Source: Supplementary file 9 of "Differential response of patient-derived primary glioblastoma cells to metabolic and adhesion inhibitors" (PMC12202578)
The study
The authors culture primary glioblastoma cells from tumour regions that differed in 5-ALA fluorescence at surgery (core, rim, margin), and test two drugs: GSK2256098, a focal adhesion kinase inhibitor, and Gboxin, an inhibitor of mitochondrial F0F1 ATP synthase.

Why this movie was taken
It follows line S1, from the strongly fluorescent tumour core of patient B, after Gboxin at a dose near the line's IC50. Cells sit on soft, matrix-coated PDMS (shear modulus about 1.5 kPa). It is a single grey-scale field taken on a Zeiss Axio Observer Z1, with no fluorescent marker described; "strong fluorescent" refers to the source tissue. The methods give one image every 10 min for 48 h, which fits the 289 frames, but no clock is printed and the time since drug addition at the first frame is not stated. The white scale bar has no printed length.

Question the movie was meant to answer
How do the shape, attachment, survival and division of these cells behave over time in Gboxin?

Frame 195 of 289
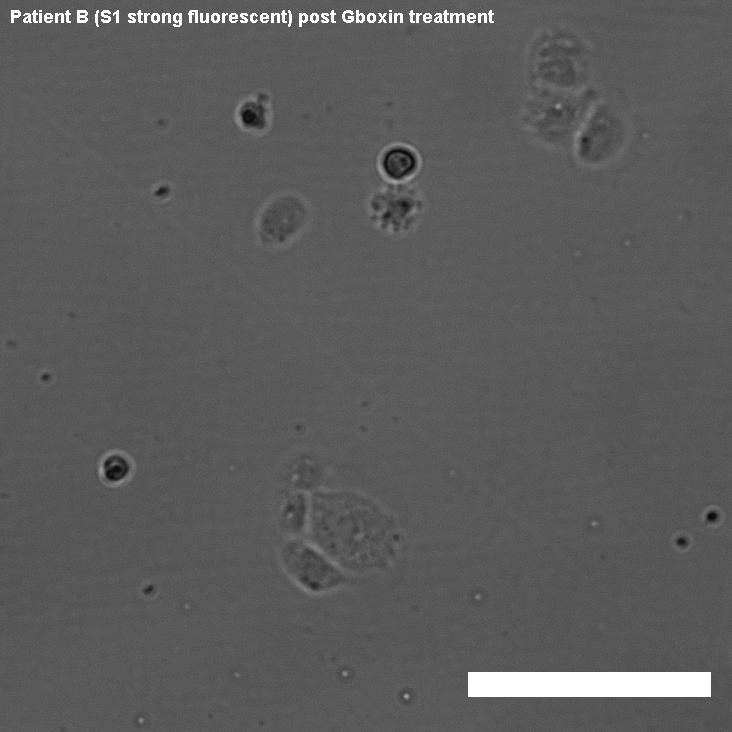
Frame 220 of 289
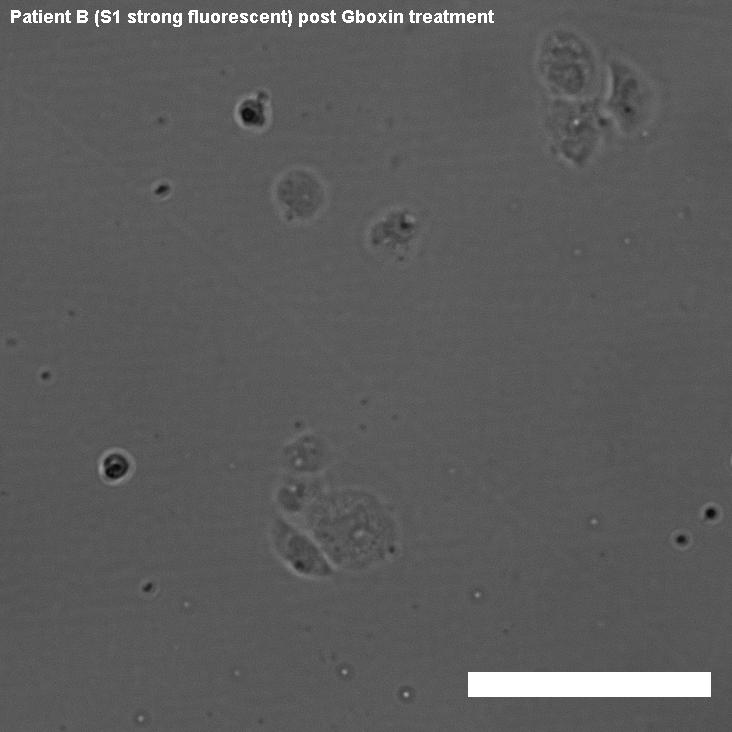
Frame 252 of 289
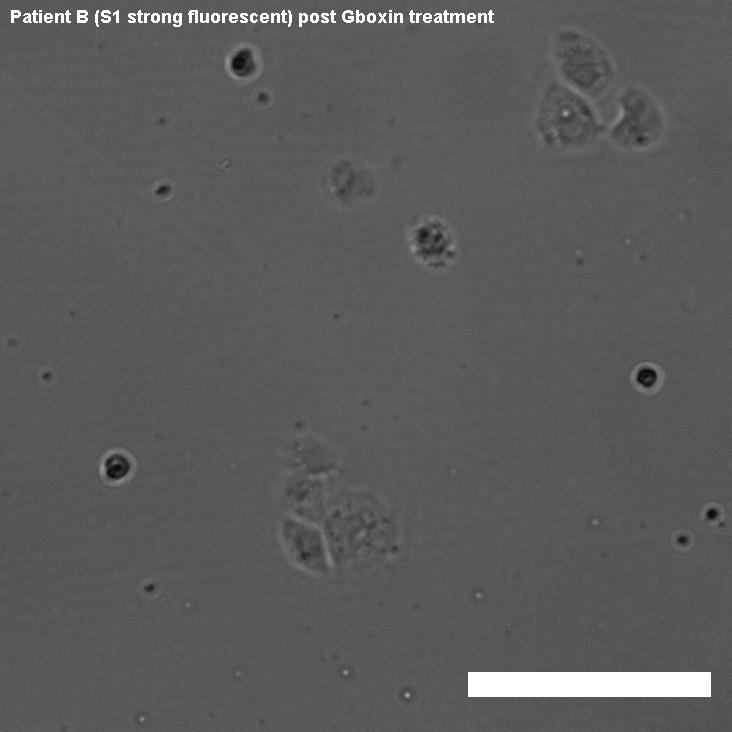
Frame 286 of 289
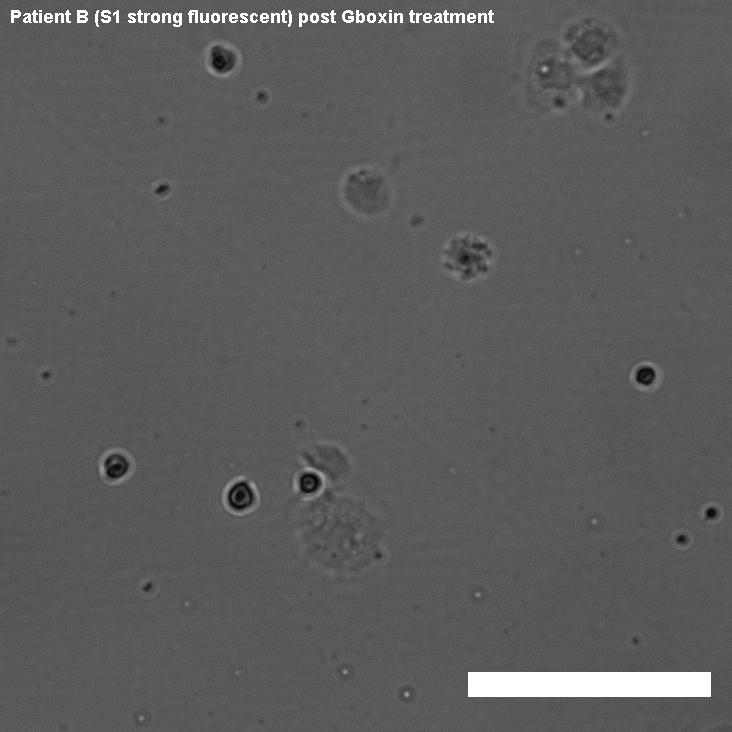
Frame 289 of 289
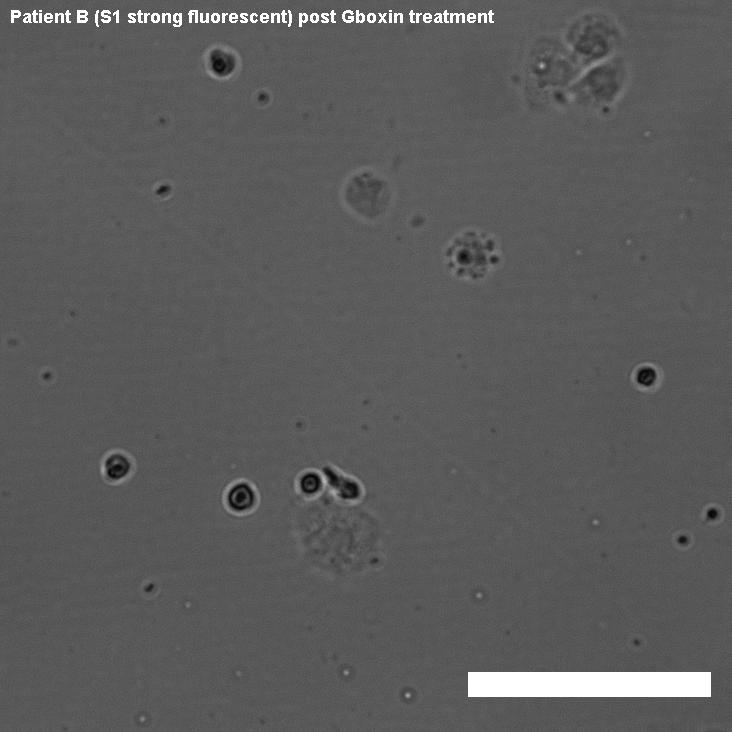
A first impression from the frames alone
Collapse passes from cell to cell along a contacting chain and spares the large flat neighbour. Seen: the slender cell is dark and blebbing at frame 272. It and its small neighbour are refractile teardrops at 280, both are spheres at 286, and the far cell has collapsed at 289. The order follows adjacency. These cells had stayed joined for over 20 h, and the large cell they all bordered remains flat. The solitary granule-bearing cell also survives, which weakens simple loss of mutual support as the cause. Inference: each collapse may pull on or release its neighbour, pass on a signal such as calcium, ATP release or ROS, or the three may be similarly sensitive sisters.

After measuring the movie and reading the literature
Three touching tumour cells collapse within three hours
In one drug-treated glioblastoma field, three touching small cells lost their spread shape one after another over about three hours while the large flat cell beside them stayed put, but this single run cannot show whether collapse passed between cells or three similar cells failed close together in time.

The decisive tests (many fields, ablation, calcium or caspase imaging) cannot be run here, and the one contact test that could be run leans against my preferred reading. So the cause stays open.

Near the end of this 48 h movie of S1 glioblastoma cells in Gboxin, three of four cells in the lower group lose their spread shape in turn. The slender cell thickens at frame 269, blebs hard at 270-274, shrinks to a teardrop and is off its place at 284. The small cell touching it lifts at 275-277 and is a sphere by 282. The far cell turns dark and thick at 287-288. The large cell stays flat. Drift, splicing and noise do not explain this. Two cautions: only the first cell visibly blebbed, and the last is seen for two or three frames, so its fate is unknown. Death was not measured in any.

Does collapse pass along the chain? Order alone says little: four of six orders in a three-cell line never skip a neighbour. Contact says more. Two of four cells touching a freshly collapsed cell collapsed within 20 frames, against two collapses in 1197 unexposed cell-frames; p is 0.012, or 0.025-0.033 when cell identities are shuffled and times kept. Group clustering gives 0.007-0.060. These tests are post hoc, on four events in one field.

Other cells show that contact is not enough. The large cell resists. The partner of a cell that rounded at 178 blebs about 15 frames later, perhaps in response, yet is attached at the end. In N1 a spindle cell near a condensing sphere keeps its shape about 100 frames more. A touching upper trio never collapses. Blebbing comes and goes in isolated cells.

Kinship is possible but unsupported. N1 daughters of a division at 33 fail together at 77-83, and sister death times correlate under another drug, but these three cells arrived separately. Shared small size could link them, though size could not be measured per cell.

If the bar is 100 um, spread would be 0.1-0.3 um/min, far below 5.5 um/min ferroptotic waves; a slow local cue or mechanical release remains possible.

The paper gives collapse as about 62% in 42 h. Figs 1-3 show no collapse times; Supplementary Fig. 2 was unavailable. No matching report was found. Best reading: late drug failures of neighbouring similar cells, about 60%, with local coupling of some kind about 30%.

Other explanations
1. MECHANICAL RELEASE OR PULL, about 17%. For: the small cell lifts as the slender one retracts, and the far cell changes beside the small sphere; contact excess. Against: lags of 70-110 min; the large cell, touching both, stays flat; in untreated S1 the neighbour of a mitotic rounding at 109 stayed flat, a weak control because mitosis is not collapse. The slender cell's detachment at 284 is followed by the far cell's change at 287, which neither proves nor excludes this. No traction measurement exists.
2. CHEMICAL OR JUNCTIONAL SIGNAL (calcium, ATP, ROS), about 13%. For: contact excess; bystander toxicity in glioma is known from abstracts. Against: no reporter; large neighbour untouched. If the bar (243 px) is 100 um, as in the Fig. 2 legend but not printed in the movie, spread is about 0.26-0.30 then 0.11 um/min, roughly 20-50 times slower than ferroptotic waves at 5.5 um/min in culture, and 4-12 times slower than 1.3 um/min in limb. This disfavours a fast wave, not a slow local cue.
3. SISTERS with correlated failure times, about 8%. For: in N1, daughters of a division at frame 33 fail together at 77-83. Against: these three arrived separately; sisterhood before frame 1 cannot be excluded.
4. IMAGING ARTEFACT, under 2%. The focus and position shift is at 141-145; background std is 1.3-1.6 throughout and other cells are unchanged.

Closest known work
NEAREST OPENED: PMC11639682 (passages): death spreads between human cells as ROS-driven ferroptotic waves at about 5.5 um/min and across 35-118 um gaps. Same: ordered failure of neighbours. Differs: cultures showing mm-scale spread, measured death, much faster. Left as new here: one uninstrumented three-cell sequence in Gboxin-treated glioblastoma cells.
PMC12202578 (source, opened): same cells and drug; percentage only.
PMC6303304 (passages): times to death of sister leukaemia cells correlate after vincristine; supports shared sensitivity.
PMC13066480 (opened by word search): S-Gboxin in glioblastoma; my words found no time-lapse or neighbour analysis.
Abstracts only: PMC3779319 (apoptosis-induced apoptosis in fly discs); PMC2898703 and PMC1080125 (engineered HSV-TK bystander toxicity); PMC3402439 (oxidative insult through gap junctions); PMC13503882 (ferroptotic propagation perspective, including contact-dependent spread).

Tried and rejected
Box traces as onset measures for the three cells: contaminated by neighbours; replaced by connected deep-dark blobs, which pick up the obvious slender-cell collapse. Whole-field dark-object log: floaters and debris, truncated; not used. Automatic footprint per cell: touching cells merge, so size dependence is by eye only. Birth of the three from each other in the movie: rejected. N2 pair (about 142 and 150): not touching, and both had rounded or blebbed and recovered before, so not counted as a repeat. Order of collapse as evidence: 4 of 6 orders in a three-cell line never skip a neighbour, so it says little (arithmetic).

